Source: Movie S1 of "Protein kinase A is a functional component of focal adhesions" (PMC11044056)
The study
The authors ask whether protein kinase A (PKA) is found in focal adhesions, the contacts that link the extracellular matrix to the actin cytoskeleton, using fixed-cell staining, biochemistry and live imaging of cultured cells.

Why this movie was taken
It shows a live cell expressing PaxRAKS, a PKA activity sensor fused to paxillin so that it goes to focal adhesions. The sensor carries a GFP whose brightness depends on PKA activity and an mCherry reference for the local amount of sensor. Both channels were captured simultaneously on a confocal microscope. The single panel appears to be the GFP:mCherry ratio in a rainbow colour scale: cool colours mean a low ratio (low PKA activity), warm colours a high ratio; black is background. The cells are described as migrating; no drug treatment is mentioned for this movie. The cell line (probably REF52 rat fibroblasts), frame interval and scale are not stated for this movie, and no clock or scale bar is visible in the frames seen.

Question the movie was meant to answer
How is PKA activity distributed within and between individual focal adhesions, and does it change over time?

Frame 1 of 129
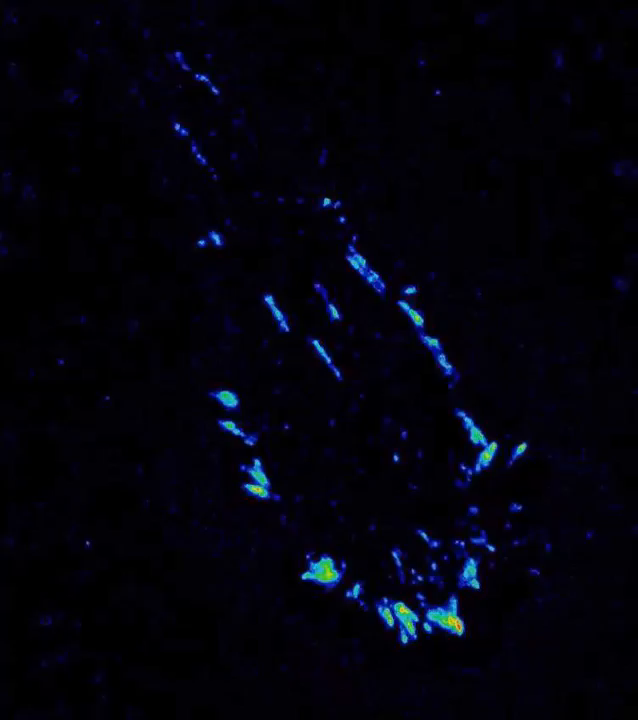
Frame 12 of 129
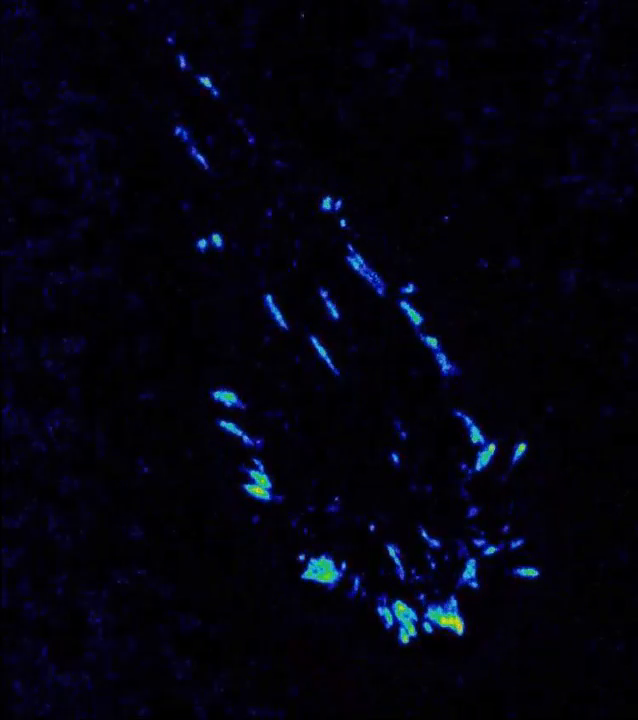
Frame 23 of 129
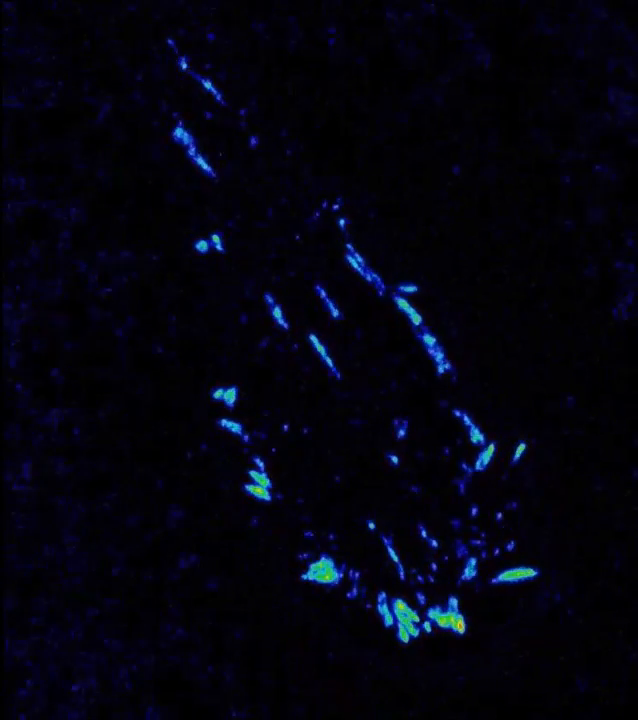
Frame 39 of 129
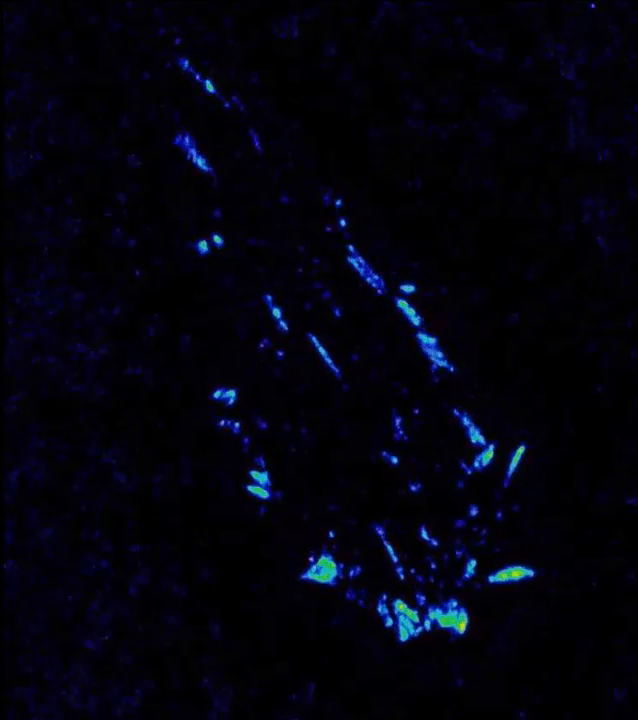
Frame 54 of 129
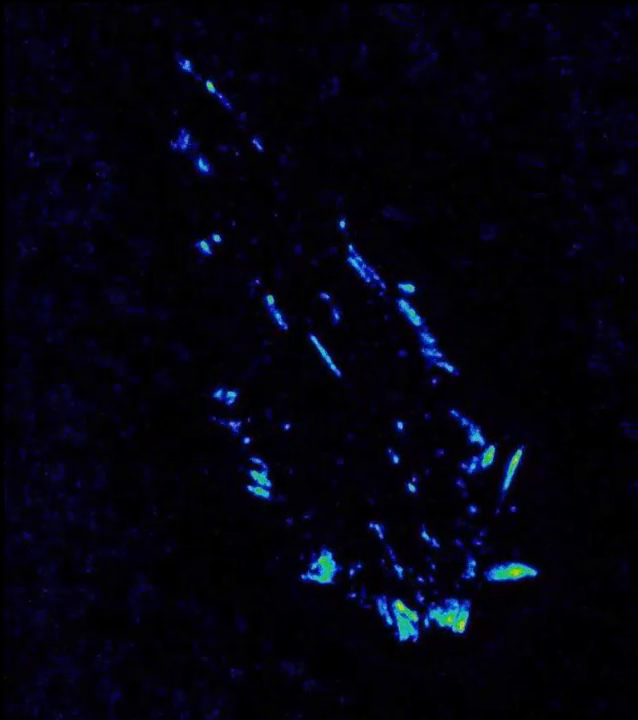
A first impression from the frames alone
The highest sensor ratio appears to pass from the tip of the broad end to its two lateral corners, then partly back. The notes read opposite trends as independent local control, but viewed together they have a spatial order. Early frames (1 to 26) have the strongest peak at the tip contact's corner. As that corner cools (about 59 to 78), the young adhesion and the bar left by the rounded adhesion, on opposite sides, hold the hottest sites (about 81 to 111). Around 118 to 126 the margin of the tip heats again in the new outer contact and the lower strip of the neighbouring contact. The order is seen. A handover of load or polarity between adhesions, with PKA following it, is inference. Front-biased and tension-sensitive PKA activity is known from other cells, but exchange among a few dominant adhesions would be a different level of organisation.

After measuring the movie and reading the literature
Adhesion hot spots shift; no exchange shown
In one cell the adhesion with the strongest kinase-sensor colour changes during the movie, but the measurements do not show one adhesion handing its signal to another, and growth, thinning and renewal of separate adhesions fit at least as well.

The claim that PKA activity passes between adhesions needs raw GFP and mCherry traces, a mutant-sensor control, force or edge data, and many cells. None is available: this is one cell, six adhesion regions, and 87 distinct images among 129 frames. Mechanism is untested.

The rank order is seen. The tip contact is hottest in 27 of 27 distinct images up to frame 39, the lead is mixed until 57, and a lateral adhesion leads in every distinct image from 59 to 120.

The passage is not seen. The right adhesion is newborn and reaches high colour by frame 26, when the tip is still near its maximum; it is flat during the tip's steepest fall. At fixed depth inside the adhesion it does not rise. Only one of two corners, the left, warms at fixed depth. The return is one image long for the tip zone (122), and tip and corners warm together late (r +0.60 and +0.48). Much of it is a new narrow contact.

Tip and corners anticorrelate slowly (-0.47, -0.37), but smooth unrelated traces do so too: p 0.37 and 0.19, 0.22 and 0.43 with a random-walk null, and about zero on linear detrending. Fast fluctuations are uncorrelated. Fast exchange of 0.05 index would probably show; 0.02-0.03 would be missed.

Several results go against a simple size explanation. Tip and left still oppose each other at fixed depth (r -0.52, p 0.16). Size explains 86% of tip variance but 39% and 46% for neighbour and left, and it is measured on the same hue image, so it is partly circular. Left warms beyond its size, and three regions are hotter than predicted at 118-126. A mid-left adhesion anticorrelates with left, right and vert at p 0.03-0.04, uncorrected for 15 pairs, though not after size adjustment. That adjustment also removes significance from the tip-neighbour positive control, so it is weak evidence (all).

I conclude that adhesions growing, thinning and being renewed separately, some probably with real local PKA changes, are the best reading, at about 65%. The paper's Fig. 4G, where stable adhesions have higher mean ratios, fits state-dependent activity. It reports differences between adhesions, but I found no order across them. Fig. 4 was viewed whole and in crops; Figs 1, 3 and S4 were also opened.

The nearest paper opened reports sequential FAK activity and traction across adjacent growing adhesions (PMC12494029). What is left as new is a change of rank among PKA hot spots in one cell, without shown coupling.

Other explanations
Rivals 1, 2 and 5 can coexist.
1. Display/normalisation effect (edge blur, background offset, thickness leaking into the ratio): about 40% that it accounts for a large part. For: index rises from 0.27 at the rim to 0.50 at 5-7 px depth. Against: depth-matched changes in tip and left; a narrow red contact.
2. Genuine local PKA changes in separate adhesions, uncoordinated: about 50% for tip, left and the new contact. For: size residuals in left and at 118-126; the mutant sensor is flat in the paper's Fig. 4C. Against: no mutant or raw channels for this cell.
3. Exchange or handover of load/polarity: about 8%. For: rank order; tip and left opposite at fixed depth (r -0.52). Against: random-walk p 0.16, right does not take part, joint late rise, 1 cell.
4. Focus drift or bleaching as main cause: about 5%. For: tip and neighbour dip together in frames 81-111. Against: left and right stay hot in the same frames.
5. Local renewal at the tip causing the late reheating: about 55%. For: new contact seen by 104 and hot by 122. Against: neighbour and vert also rise beyond their size at 118-126, so a wider brief rise is possible; the cell edge is not visible.

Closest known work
Nearest: PMC12494029 (opened passages; Mechanochemical waves in focal adhesions, 2025). Same: kinase activity followed across adjacent FAs of a migrating cell, propagating sequentially; it also discusses earlier work on autonomous, out-of-phase force fluctuations in neighbouring FAs. Differs: FAK not PKA, measured traction, growing neighbours in a protrusion. Left as new here: only a change of rank among PKA-sensor hot spots in 1 cell, without shown coupling.
PMC11044056 (opened; source): same sensor; ratio varies with FA state; no between-FA timing found.
PMC4935953 (opened passages): Src/FAK activity coupled to assembly within single FAs; no between-FA test in the passages read.
PMC9361040 (opened passages): review; leading-edge PKA is sensitive to contractility, and membrane PKA hot spots are not directly correlated with adhesions (it cites McKenzie 2020, not opened).
PMC5988567 (abstract only): adhesive-force redistribution on cell collision; no PKA mentioned there.

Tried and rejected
First ROIs were misplaced and redrawn. The first full-frame hue conversion ran out of memory. Lagged cross-correlation of the detrended tip with left and right: no peak beyond 0.16. Frame-difference correlations: -0.14 (left), +0.13 (right). Phase-randomised surrogates gave p of 0.004 or less for several mid-left pairs; because they handle trends poorly I added a random-walk null, under which these weaken to p 0.03-0.04. Hue was not calibrated to the 1.0-1.5 scale of Fig. 4D because Movie S2 shows the same adhesion in warmer colours. The frame interval could not be established.

